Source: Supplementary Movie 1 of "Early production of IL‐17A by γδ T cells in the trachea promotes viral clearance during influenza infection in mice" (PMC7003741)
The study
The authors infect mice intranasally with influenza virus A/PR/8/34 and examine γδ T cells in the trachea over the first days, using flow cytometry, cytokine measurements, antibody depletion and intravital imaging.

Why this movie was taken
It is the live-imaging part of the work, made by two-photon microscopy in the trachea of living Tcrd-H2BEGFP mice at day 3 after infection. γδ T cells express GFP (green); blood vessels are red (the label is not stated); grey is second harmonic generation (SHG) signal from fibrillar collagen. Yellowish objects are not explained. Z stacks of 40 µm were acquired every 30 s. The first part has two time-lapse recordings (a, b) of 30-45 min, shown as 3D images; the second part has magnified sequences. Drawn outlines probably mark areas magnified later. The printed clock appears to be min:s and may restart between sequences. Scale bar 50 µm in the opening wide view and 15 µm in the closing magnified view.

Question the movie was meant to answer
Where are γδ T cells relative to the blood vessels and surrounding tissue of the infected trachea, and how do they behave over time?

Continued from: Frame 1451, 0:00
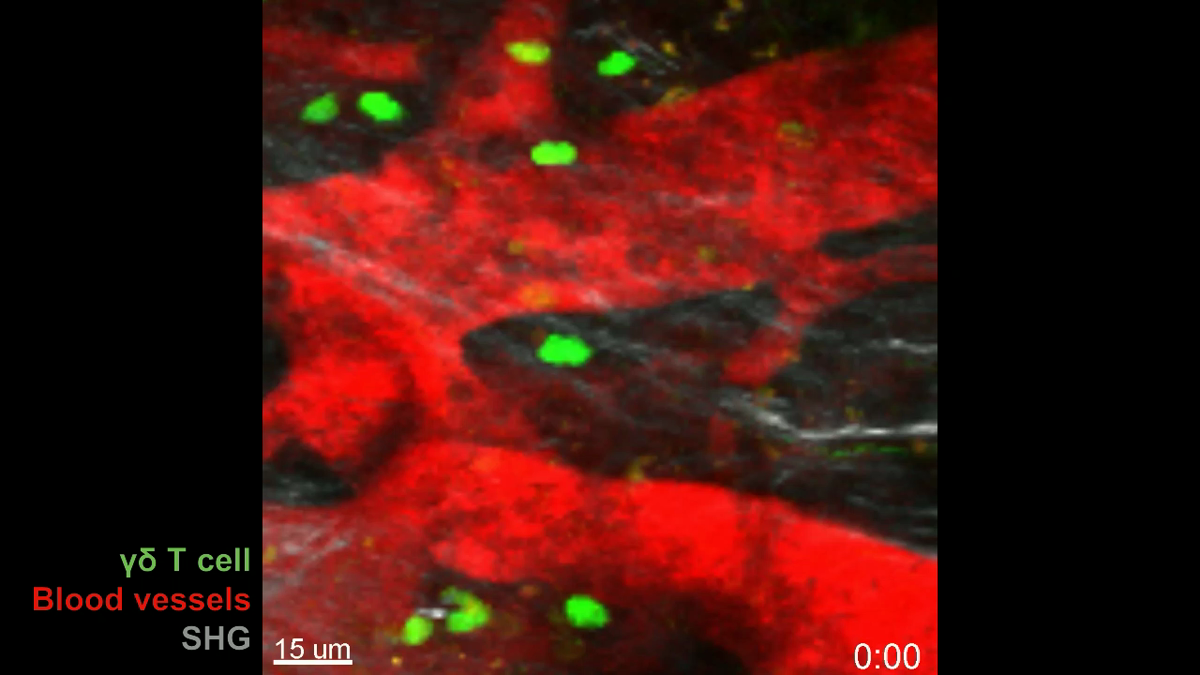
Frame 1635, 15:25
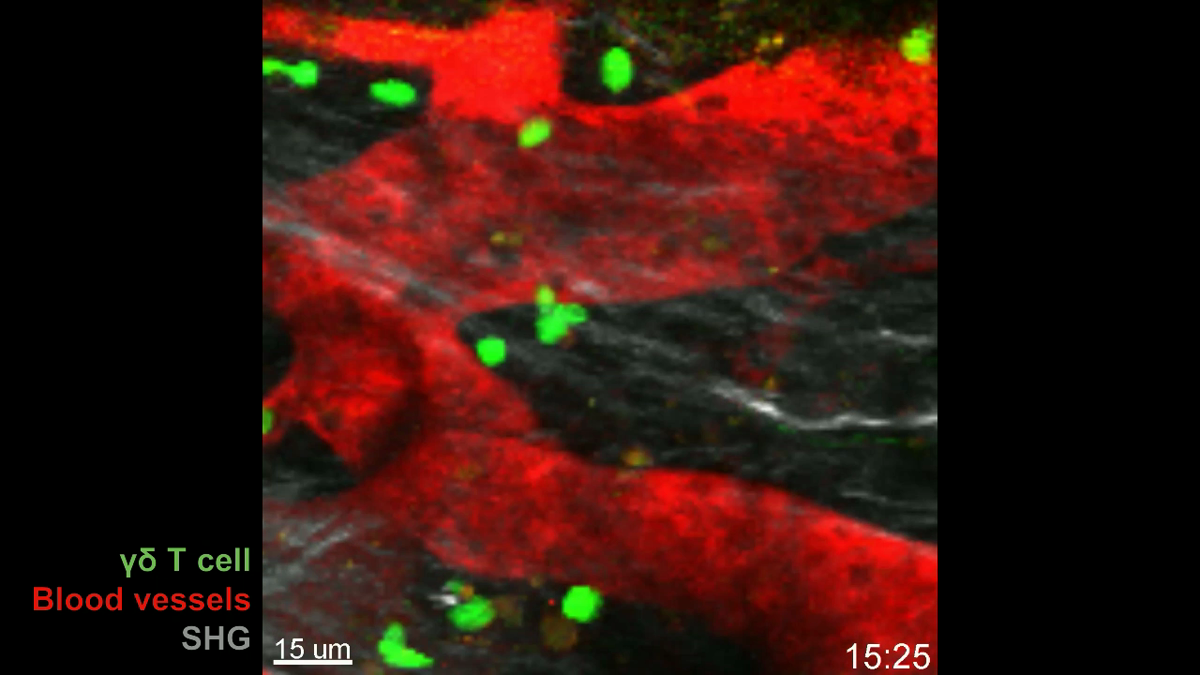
A γδ T cell appears to be leaving the upper vessel for the collagen gap, a second apparent exit after the one at the fork. Its nucleus first overlaps the vessel at 5:28, reaches the margin by 5:58 and stays there for over 5 minutes. It becomes lobed from 11:26, stretches across the margin by 13:26, and by 14:25 most of it lies irregularly in the gap, leaving a thin lobe over the margin that persists at 15:25. This fits arrest, then a nucleus squeezed through the wall mostly within a minute or two. However, its GFP area nearly doubles, from about 35 to 64 µm², whereas the fork cell's changed little. A second nucleus joining the first at about 11:30 is therefore a serious alternative; flattening or a shift into better-imaged depth could also enlarge it.

The gap's original cell creeps about 14 µm to its tip, roughly 1 µm/min, as expected of slow interstitial migration. Another nucleus crawls about 16 µm along the lower branch from the gap's tip between 2:59 and 4:58, then holds that margin until 13:26 and is gone by 13:55, perhaps released into blood. Near the upper side vessel, a probable single cell travels over 40 µm, much of it before 7:28, so motility differs widely among neighbours.

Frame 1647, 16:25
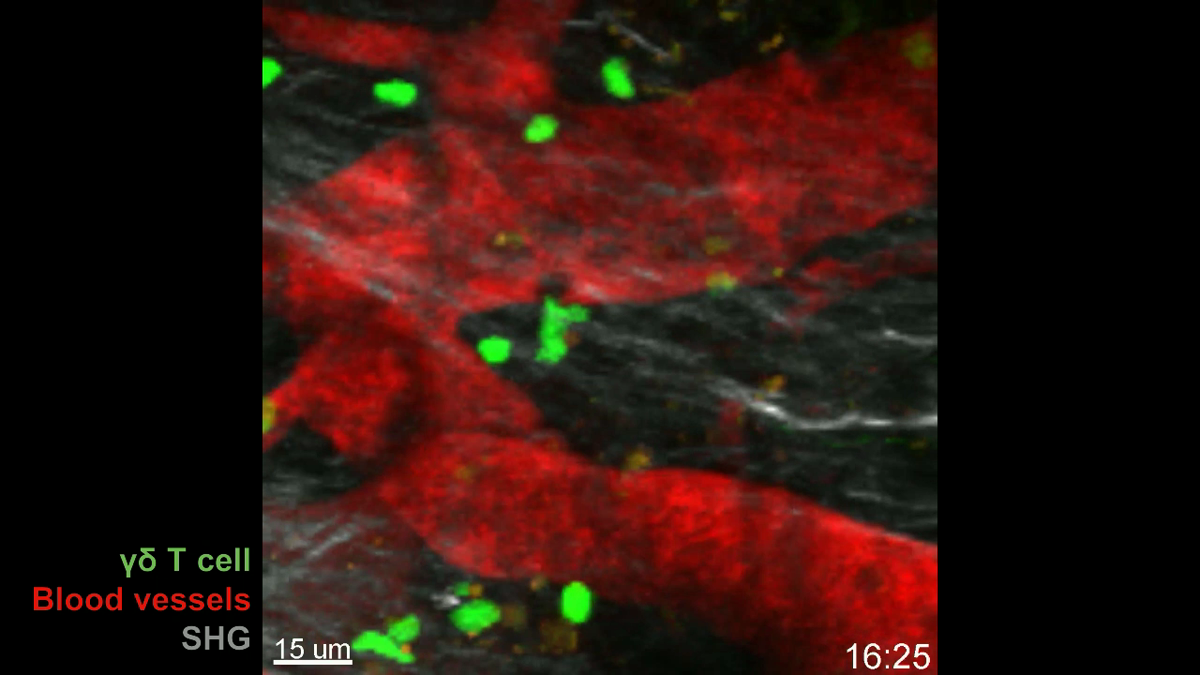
The exiting γδ T cell has apparently pulled the last of its nucleus through the wall of the upper vessel. A thin GFP lobe still reaches the margin at 15:55, but by 16:25 all the GFP lies in the collagen gap. The nucleus has lengthened to about 12 µm and its leading end has advanced roughly 4 µm, so this cell, unlike the one at the fork, seems to be heading straight into the matrix. Its branched outline suggests chromatin pushed into several gaps between fibres, but with a GFP area still almost twice that at the margin, two overlapping nuclei remain a real possibility.

A dark spot about 5 µm wide now interrupts the vessel label just inside the exit site. It may be the cell's GFP-free trailing cytoplasm still excluding plasma label. Similar dark spots come and go elsewhere in this vessel, however, so an unlabelled blood cell at the same place is at least as likely.

The gap's original cell stays rounded at its tip. A mixed-signal body appears about 30 µm along the margin at 16:25, possibly another γδ T cell arresting, but it is seen only once.

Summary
In the day 3 influenza-infected trachea, γδ T cells form a large interstitial pool that blood-borne cells appear to join. In the first recording (1:00-16:25), about a hundred GFP-positive nuclei lie mostly among collagen fibres or beside vessels. Some hold position, some creep at about 1 µm/min and a few travel tens of micrometres. The second field holds fewer cells, one of which rests and then runs about 100 µm in some 6 minutes (20:00-26:30).

At the fork, a γδ T cell seems to roll in (4:29) and arrest at the crotch (4:59). Its nucleus squeezes out as a dumbbell (11:00) and clears the vessel label by 12:30, then stays beaded beside the wall until 44:32. A second cell crawls along the other arm (32:01-35:01), then disappears, probably into the flow. A third holds a side branch until 38:31, then moves on along the trunk. At the first site, another cell arrests by 5:58 and enters the collagen gap mainly between 13:26 and 14:25.

This fits known leukocyte recruitment in inflamed venules: selectin-mediated rolling, integrin-mediated arrest and crawling, then nuclear deformation through the wall. The movie shows the behaviours, not the molecules.

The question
The movie answers this partly. Location is fairly clear: most γδ T cells are extravascular, spread unevenly through the wall, with some against vessels and a few apparently inside (wide views at 1:00 and 32:01). Behaviour is mixed: stationary, slowly migrating, fast-moving, briefly vessel-bound and apparently emigrating. The best evidence for exit is the fork sequence (4:59, 8:59, 11:00, 12:30), where nuclear area stays nearly constant; the gap sequence (5:58, 12:26, 13:26, 14:25, 16:25) is weaker because the GFP area nearly doubles, so two nuclei may be involved.

Projection cannot prove that a nucleus crossed the wall, and 30 s sampling leaves some identities uncertain. Two apparent exits do not give a recruitment rate, and without an uninfected trachea neither exit nor motility can be attributed to infection.

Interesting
First, the fork cell stays beside the venule for about 32 minutes after a crossing of about 3 minutes, whereas the gap cell heads straight into the matrix. T cells leaving lymph node venules cross in about 1.5 minutes and then spend about 20 minutes in a perivascular sleeve, mostly crawling (PMC9715433), so the stillness is the unusual part. Basement membrane or pericytes may form a second barrier that varies by site. The pause is clear, its cause a guess. Label laminin and pericytes and track many exits.

Second, a dark spot interrupts the vessel label just inside each exit site (8:59 at the fork, 16:25 at the gap). It may be GFP-free cytoplasm trailing the nucleus; confidence is low, since similar spots, probably unlabelled blood cells, occur elsewhere in the gap vessel. Add a membrane or cytoplasmic reporter and a pan-leukocyte label.

Third, one cell crawls to the fork and leaves without crossing, while an earlier arrival stays just outside. Local cues may attract cells, with a separate signal or cell state permitting exit; confidence is low, from few cells. Image ICAM-1 and chemokines there, and block integrins or chemokine receptors.

